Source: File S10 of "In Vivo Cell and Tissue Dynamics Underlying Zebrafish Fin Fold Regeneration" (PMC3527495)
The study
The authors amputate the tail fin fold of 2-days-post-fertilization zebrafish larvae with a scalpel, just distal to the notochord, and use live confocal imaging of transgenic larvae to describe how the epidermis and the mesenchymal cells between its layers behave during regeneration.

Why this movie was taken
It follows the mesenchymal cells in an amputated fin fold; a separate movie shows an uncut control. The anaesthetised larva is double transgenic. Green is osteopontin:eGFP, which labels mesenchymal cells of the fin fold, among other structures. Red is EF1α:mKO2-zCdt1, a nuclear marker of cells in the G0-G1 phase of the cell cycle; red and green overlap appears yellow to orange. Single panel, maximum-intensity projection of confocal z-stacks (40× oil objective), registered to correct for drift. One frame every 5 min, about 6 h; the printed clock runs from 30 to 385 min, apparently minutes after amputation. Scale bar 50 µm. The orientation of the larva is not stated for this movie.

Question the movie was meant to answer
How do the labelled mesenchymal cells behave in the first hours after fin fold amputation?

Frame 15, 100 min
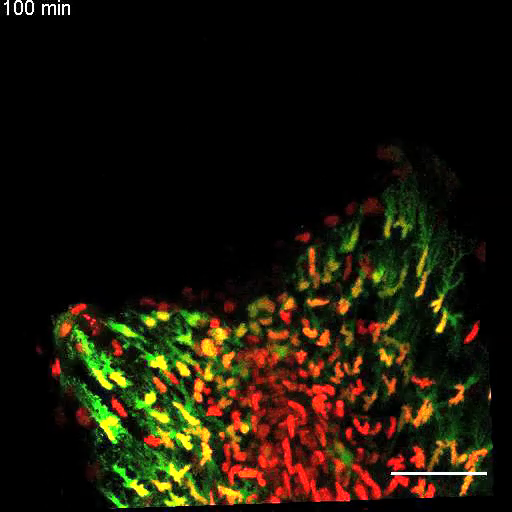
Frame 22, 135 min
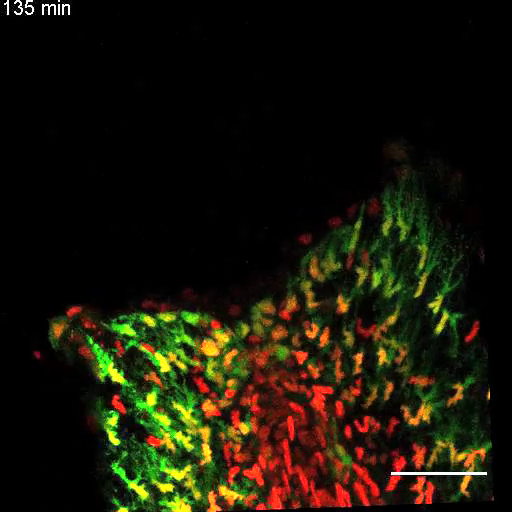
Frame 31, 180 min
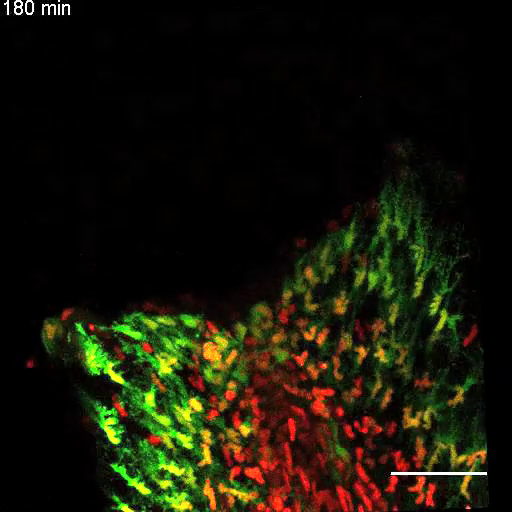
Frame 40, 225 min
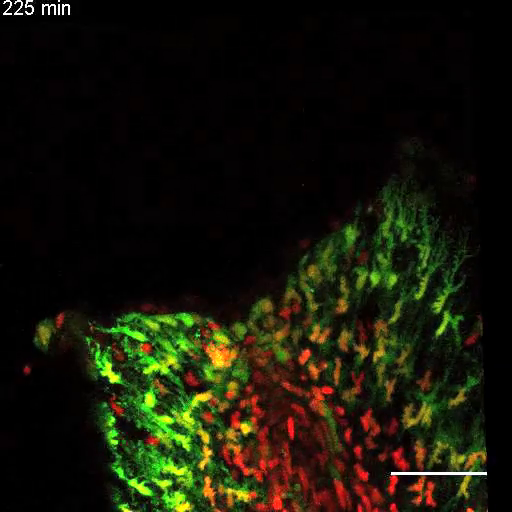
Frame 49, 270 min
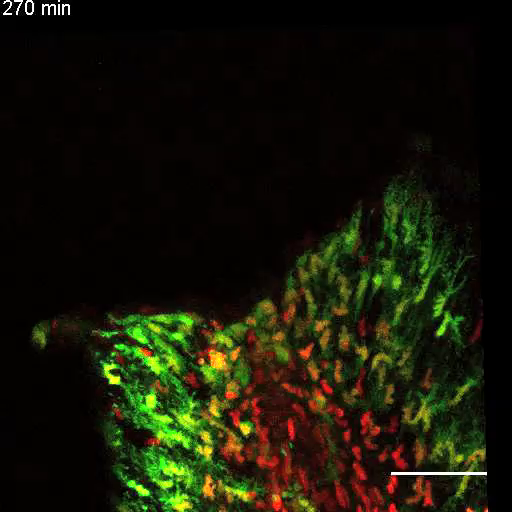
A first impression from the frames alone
Granular double-labelled body enlarges among rounded mesenchymal cells, sprouts points, becomes a rod, rounds up and loses its core. Seen: a large granular eGFP/mKO2 body becomes distinct from a cluster of rounded double-labelled cells by about 80-130 min. It spreads into a lobed shape after 210 min, bears pointed extensions at about 250 min, is rod-like at 300-340 min, compact again by 350-360 min and much dimmer by 370 min. zCdt1 should be nuclear, so granular mKO2 mixed with eGFP through a large body suggests ingested or fragmented cell contents. Inference: a phagocyte that has engulfed wound-adjacent mesenchymal cells is the leading reading. A mesenchymal cell engulfing its neighbours, or several overlapping or dying cells, remain possible. The early growth within the rounded cluster hints at where the cargo came from.

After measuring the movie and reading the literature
A bright cell changes shape beside the notochord
In one cut zebrafish tail, one very bright double-coloured body beside the notochord changes shape and creeps about 20 µm away from the wound, but the flattened images do not show that it steadily grows or swallows its neighbours, and a similar bright body sits in the one uncut fish available.

The deciding tests, single z-planes and a phagocyte marker, are not available. What follows concerns 1 body in 1 cut larva and 1 uncut control.

After the fin fold is cut, mesenchymal cells beside the notochord round up and many move towards the wound. Among them is a conspicuously bright body with both labels. The first reader saw it grow, sprout points, become a rod, round up and fade, and proposed a phagocyte that had eaten its neighbours.

The shape changes are real. The body also moves, about 21 µm net towards the trunk between frames 20 and 71, with residual drift below half a pixel. Growth is less secure. Across 15 frames its area goes up and down: 88-92 µm2 at frames 21-29, 132 when an orange cell touches it at frames 41-45, 98 at frame 49, 146 when it lies over a pair of cells at frame 57, and 67 at the end. Values of 114 and 110 at frames 33 and 53 are not explained by those contacts. The right-hand "point" is mainly the orange cell, still present at frame 72. Texture is no coarser than in other double-labelled objects. The final dimming is real on screen, but a change of depth could cause it.

Some evidence keeps uptake open. A red neighbour becomes a rim of the body and is no longer separate by about frame 21, and the lower pair is no longer resolved at the end. A ring-like particle sits beside it at frames 47-54. Red appears longer than most nuclei. I did not count neighbours systematically, and overlap in depth could produce each of these.

The uncut fish has one similar bright orange body beside the notochord from its first frame. It hardly moves, its elongation depends on the method, and it may be two cells. It shows that a body of this look can exist without a wound, not that it is the same cell type.

I favour a bright mesenchymal cell, perhaps with a partner, at about 45%; a phagocyte at about 25%. Its net speed is far below published tracked speeds of peripheral macrophages, though the two measures differ.

The source paper describes rounding and migration of this population and uses this movie in Figure 6, but the passages and panels I examined do not discuss the body. Its caspase-3 supplement tests days, not hours. What is left is one unidentified cell or cell pair with an unusual direction of movement: low interest until it is seen again with a marker.

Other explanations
1. Phagocyte with labelled cargo (about 25%). For: changing outline, red that may exceed a nucleus, persistent signal, one ring-like particle at frames 47-54, and a red neighbour that stops being separable. Against: no lasting area gain; a similar body in 1 of 1 uncut fish; net speed of about 5 µm/h, well below 150-187 µm/h for peripheral macrophages, although that is a tracked average speed at 3 dpf and mine is net displacement. The caspase-3 supplement starts at 1 day and does not test these hours.
2. Two or more bright cells overlapping throughout (about 17%). For: lobes separate and rejoin; the control body resolves into two peaks by frames 61-70. Against: continuous main track.
3. Pigment or other autofluorescence (about 8%). For: shared red/green outline and persistence. Against: weak fine-scale red/green correlation, 0.16 on average, itself weakened by clipping. No spectral or brightfield test.
4. Dying cell (about 5%). For: ring particle, late dimming. Against: hours of movement without break-up.
5. Drift or splicing: excluded for the movement over the frames tested.

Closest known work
Nearest: PMC3527495 (source, opened). Same movie and same cell population; it reports rounding and movement towards the wound. Left as new: one undescribed bright body moving towards the trunk, unidentified.
PMC6413720 (opened by keyword): peripheral tail macrophages move at an average 155.6 µm/h in intact and 186.8 µm/h in injured larvae. Same tissue and injury type; differs in age, marker, speed measure and much greater speed.
PMC8566576 (opened by keyword): macrophages make long contacts with neural-crest-derived cells in the regenerating fin fold. No engulfment passage was returned.
PMC5596562 (opened by keyword): macrophage subsets in larval fin regeneration; phagocytosis appears as background.
PMC5360449 (opened by keyword): apoptosis of regenerative cells in myeloid-deficient mutants; not live engulfment.
PMC10110399 (search abstract only): Langerhans cells engulf axon debris in adult zebrafish skin; different stage, tissue and cargo.

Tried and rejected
Plain thresholding merged the body with neighbours and was replaced by hand-marked watershed; markers were placed by eye, and identity before frame 10 is uncertain. Persistence as proof of cargo or autofluorescence was rejected because red is clipped and other bright objects also persist. Granularity as proof of cargo was rejected. Control elongation is not robust: thresholded length is 34.3 µm at frame 11 and 34.2 at frame 72, whereas a half-maximum split gives 17 then 27 µm at frames 21 and 41 and two pieces later. Searches on engulfment, osteopontin macrophages and pigment cells found no paper describing this event; the search covers only open titles and abstracts.

